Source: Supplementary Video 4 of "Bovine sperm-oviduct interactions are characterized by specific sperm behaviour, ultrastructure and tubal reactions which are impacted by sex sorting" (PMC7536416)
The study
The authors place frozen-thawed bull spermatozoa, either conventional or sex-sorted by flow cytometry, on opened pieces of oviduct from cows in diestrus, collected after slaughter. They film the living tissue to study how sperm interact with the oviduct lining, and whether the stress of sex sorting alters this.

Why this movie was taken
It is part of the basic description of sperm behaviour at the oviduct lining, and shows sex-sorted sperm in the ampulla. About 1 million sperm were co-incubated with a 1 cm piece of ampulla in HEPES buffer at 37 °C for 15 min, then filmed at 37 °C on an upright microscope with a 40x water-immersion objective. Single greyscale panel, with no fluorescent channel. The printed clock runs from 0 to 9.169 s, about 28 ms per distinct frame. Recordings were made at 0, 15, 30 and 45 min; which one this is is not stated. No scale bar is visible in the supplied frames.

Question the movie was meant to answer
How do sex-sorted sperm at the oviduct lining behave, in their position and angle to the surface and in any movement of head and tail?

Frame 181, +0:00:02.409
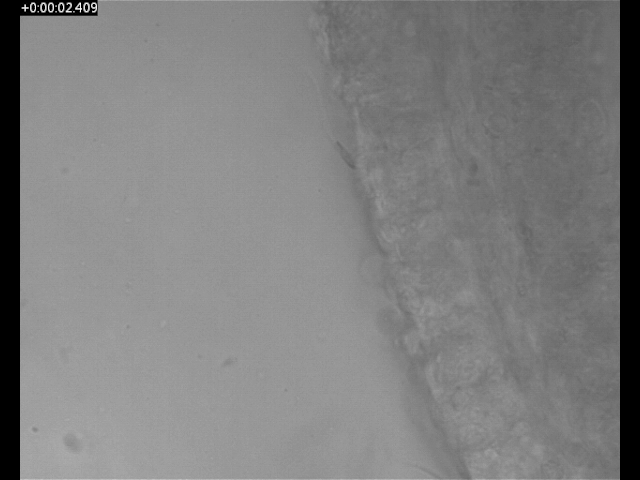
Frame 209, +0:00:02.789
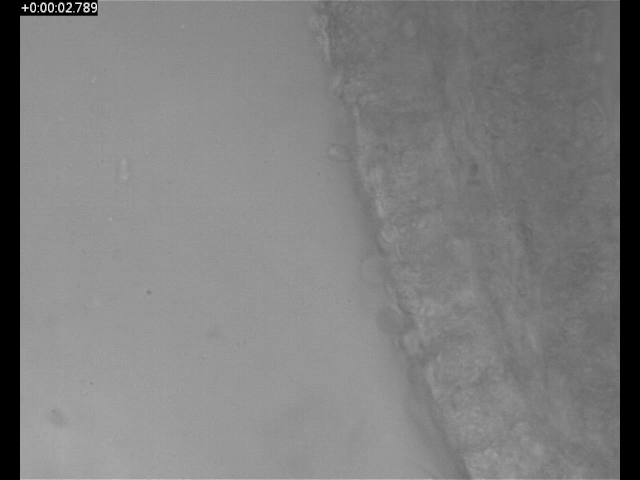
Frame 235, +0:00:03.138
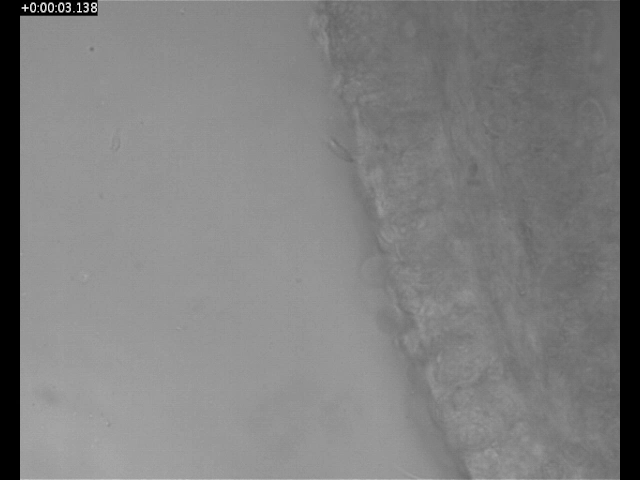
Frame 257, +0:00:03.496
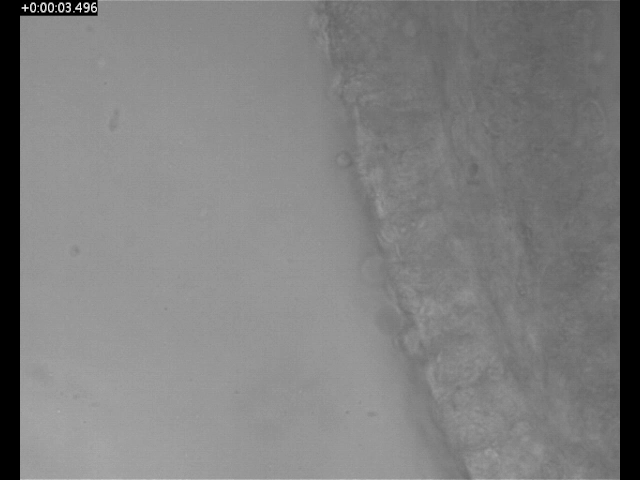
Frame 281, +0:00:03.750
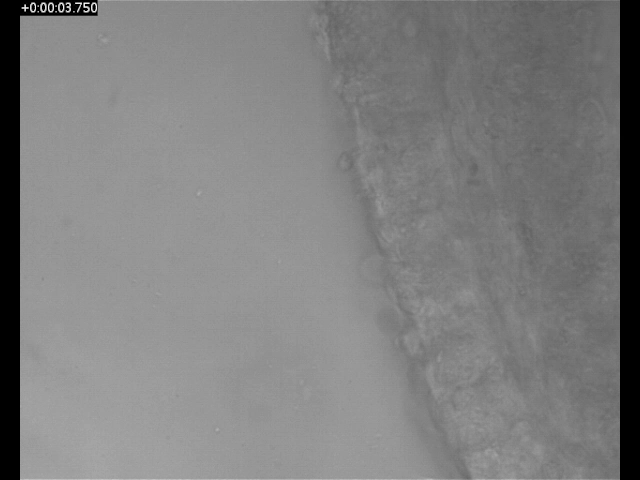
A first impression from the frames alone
A held sorted sperm turns end for end without leaving its site, and finishes facing with the drift. Frames: to about 2.4 s the head faces upstream and the tail leaves its downstream end. The head then lifts to about 45° (2.789 s), shortens to a small ring (3.496 s), and from about 4.44 s lies along the surface with the tail leaving the upstream end. Cell and site can be followed throughout. Established: free sperm tend to turn against flow, and an asymmetric beat can swing a tethered sperm round its contact. Inference: the hold acts as a swivel, and orientation at the lining is set by beat asymmetry, ciliary pushing or near-surface flow rather than by the visible drift. Flow right at the cilia was not measured and could differ from the drift farther out, so 'with the flow' applies only to the open fluid. The event answers the position-and-angle question in an unexpected way: the angle is a changing state of a held cell, so a single snapshot would misreport it.

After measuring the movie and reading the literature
Attached sperm flips end for end in place
One bull sperm held on the oviduct lining swung from facing against the drifting fluid to facing with it over about two to three seconds without letting go, which looks like a slower single turn of a rotation the authors show in another sperm.

What turned this cell was not tested; that it turned is seen, in one cell.

A sperm waiting on the oviduct lining is usually described by one angle, as if it were parked. Here one sex-sorted bull sperm, the only held cell that can be followed in the movie, changes which way it is parked.

For the first two seconds the front of its head touches the lining and its tail streams up the picture. Debris in the open fluid drifts the same way, in 59 of 61 tracks, so the cell faces upstream. From about 1.5 to 2.5 s the visible tail shortens and the head looks ever shorter, until at about 3.5 s it is a small ring: a head tilted steeply out of the image. It then lengthens the other way, and from about 4.6 s a beating tail plainly leaves the opposite end. A map of tail direction shows +100 to +150 degrees, then nothing in plane for about 1.1 s, then -85 degrees to the end. The cell now faces down the open-fluid drift.

It is almost surely one cell. The head can be followed through the turn, though faint in a few frames, and nothing is seen to arrive or leave. Tissue is still to 0.1 pixel and the clock runs in order. One correction: the head keeps its footprint, but its front end moves most of a head length, so the contact swivelled or shifted from tip to side.

The drift did not reverse, so a change in the open flow did not cause this. I slightly favour the tail's own beat: human sperm tethered to glass revolve at up to half a turn per second, a similar speed. Against a firm verdict, nearby lining flickers at about the tail's frequency, beat shape could not be measured, and flow at the surface is unknown. Cilia remain a real rival.

Is it new? Only partly. The same paper reports 360-degree rotation of head and tail in some held sex-sorted sperm, and its Movie 5 shows wide swings and similar tilted views many times over. Two conventional cells, in Movies 3 and 7, keep their side for about 15 s; four chosen cells say nothing firm about sorting. What the passages and Figs 1 and 2 leave out is that this cell, offered as 'lagging' and pictured by one still, made such a turn. It is a single slow case resembling a known behaviour, and a caution that one snapshot may misstate how a bound sperm sits.

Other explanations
1. Cilia swing or hand over the head (contact from tip to side). For: front end shifts about 27 px; lining next to the cell is active (weak 4.4 Hz peak at one patch, ~10.5 Hz at two others, a weak 3 Hz peak at another). Against: the strong ~2.8 Hz bob is found only at the cell, so it may belong to the cell; not decisive. About 30% as main driver, and may act with the tail.
2. Local flow or an eddy at the surface. For: near-wall flow unmeasured. Against: lumen drift did not reverse (16 of 18 tracks up during the turn). Note that a cell held at its front by drag alone would point upstream, as it did early, so the late pose is not what the open flow would give. About 15%.
3. Swap of two sperm. Against: head followed through the turn with no arrival or departure seen, smooth change of length. The head is faint in a few frames. About 3%.
4. Splice, focus change or tissue movement. Against: checks. About 1%.
5. Late tail is an epithelial edge. For: it lies against beating lining and flickers near ciliary frequency. Against: absent before frame ~320 in the map, seen as a line joined to the head in frame 343. About 1%.
6. Roll about the long axis only. Occurs (face/edge alternation) but cannot move the tail to the other end. Rejected as full account.

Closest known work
Nearest: PMC7536416 (opened, source): held sex-sorted sperm rotating head and tail; differs in being repeated 360 degree rotation in another cell, without relation to flow, while the present cell is filed as lagging. What is left as new: one slow half-turn in a cell labelled lagging, ending faced down the open-fluid drift. 
PMC5680276 (opened): human sperm tethered by the head to glass revolve round the tether at 0-0.5 Hz through a second harmonic in the beat; same principle and speed range, differs in species, flat glass, no cilia. 
PMC4354980 (opened): loosely tethered mouse sperm spin, change direction after spontaneous rolls, and reattach reoriented; differs in glass and species. 
PMC11584178 (opened): mouse sperm hook as pivot and anchor on uterine epithelium; differs in being hook-based and about travel direction. 
PMC4031982 and PMC8387022 (abstracts only): bull sperm rheotaxis and rolling near walls in flow; about free sperm, not a held cell's reversal. 
PMC4832340 (keyword search only): ex vivo oviduct model; no passage on rotation found.

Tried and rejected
Duplicate/splice check, clock reading and tissue registration: no artefact. Blob-ellipse tracking of the head failed: the background carries the held head and the automatic axis jumps, so no numeric head-axis track exists; landmarks are by eye, supported by kymograph and polar tail map, the latter also finding the known swings of Movie 5. Movie 5's map has streaks from moving tissue. Spectra of the lining were weak and cannot separate cilia from tail. The upper control strip in a check was raised by passing debris in frames 181-234, above the signal itself, so those blocks were not used. My first draft called the bob phase-regular; that was not tested and is withdrawn. Whether the tail swung towards or away from the objective cannot be told. One literature read failed because I gave a wrong identifier.

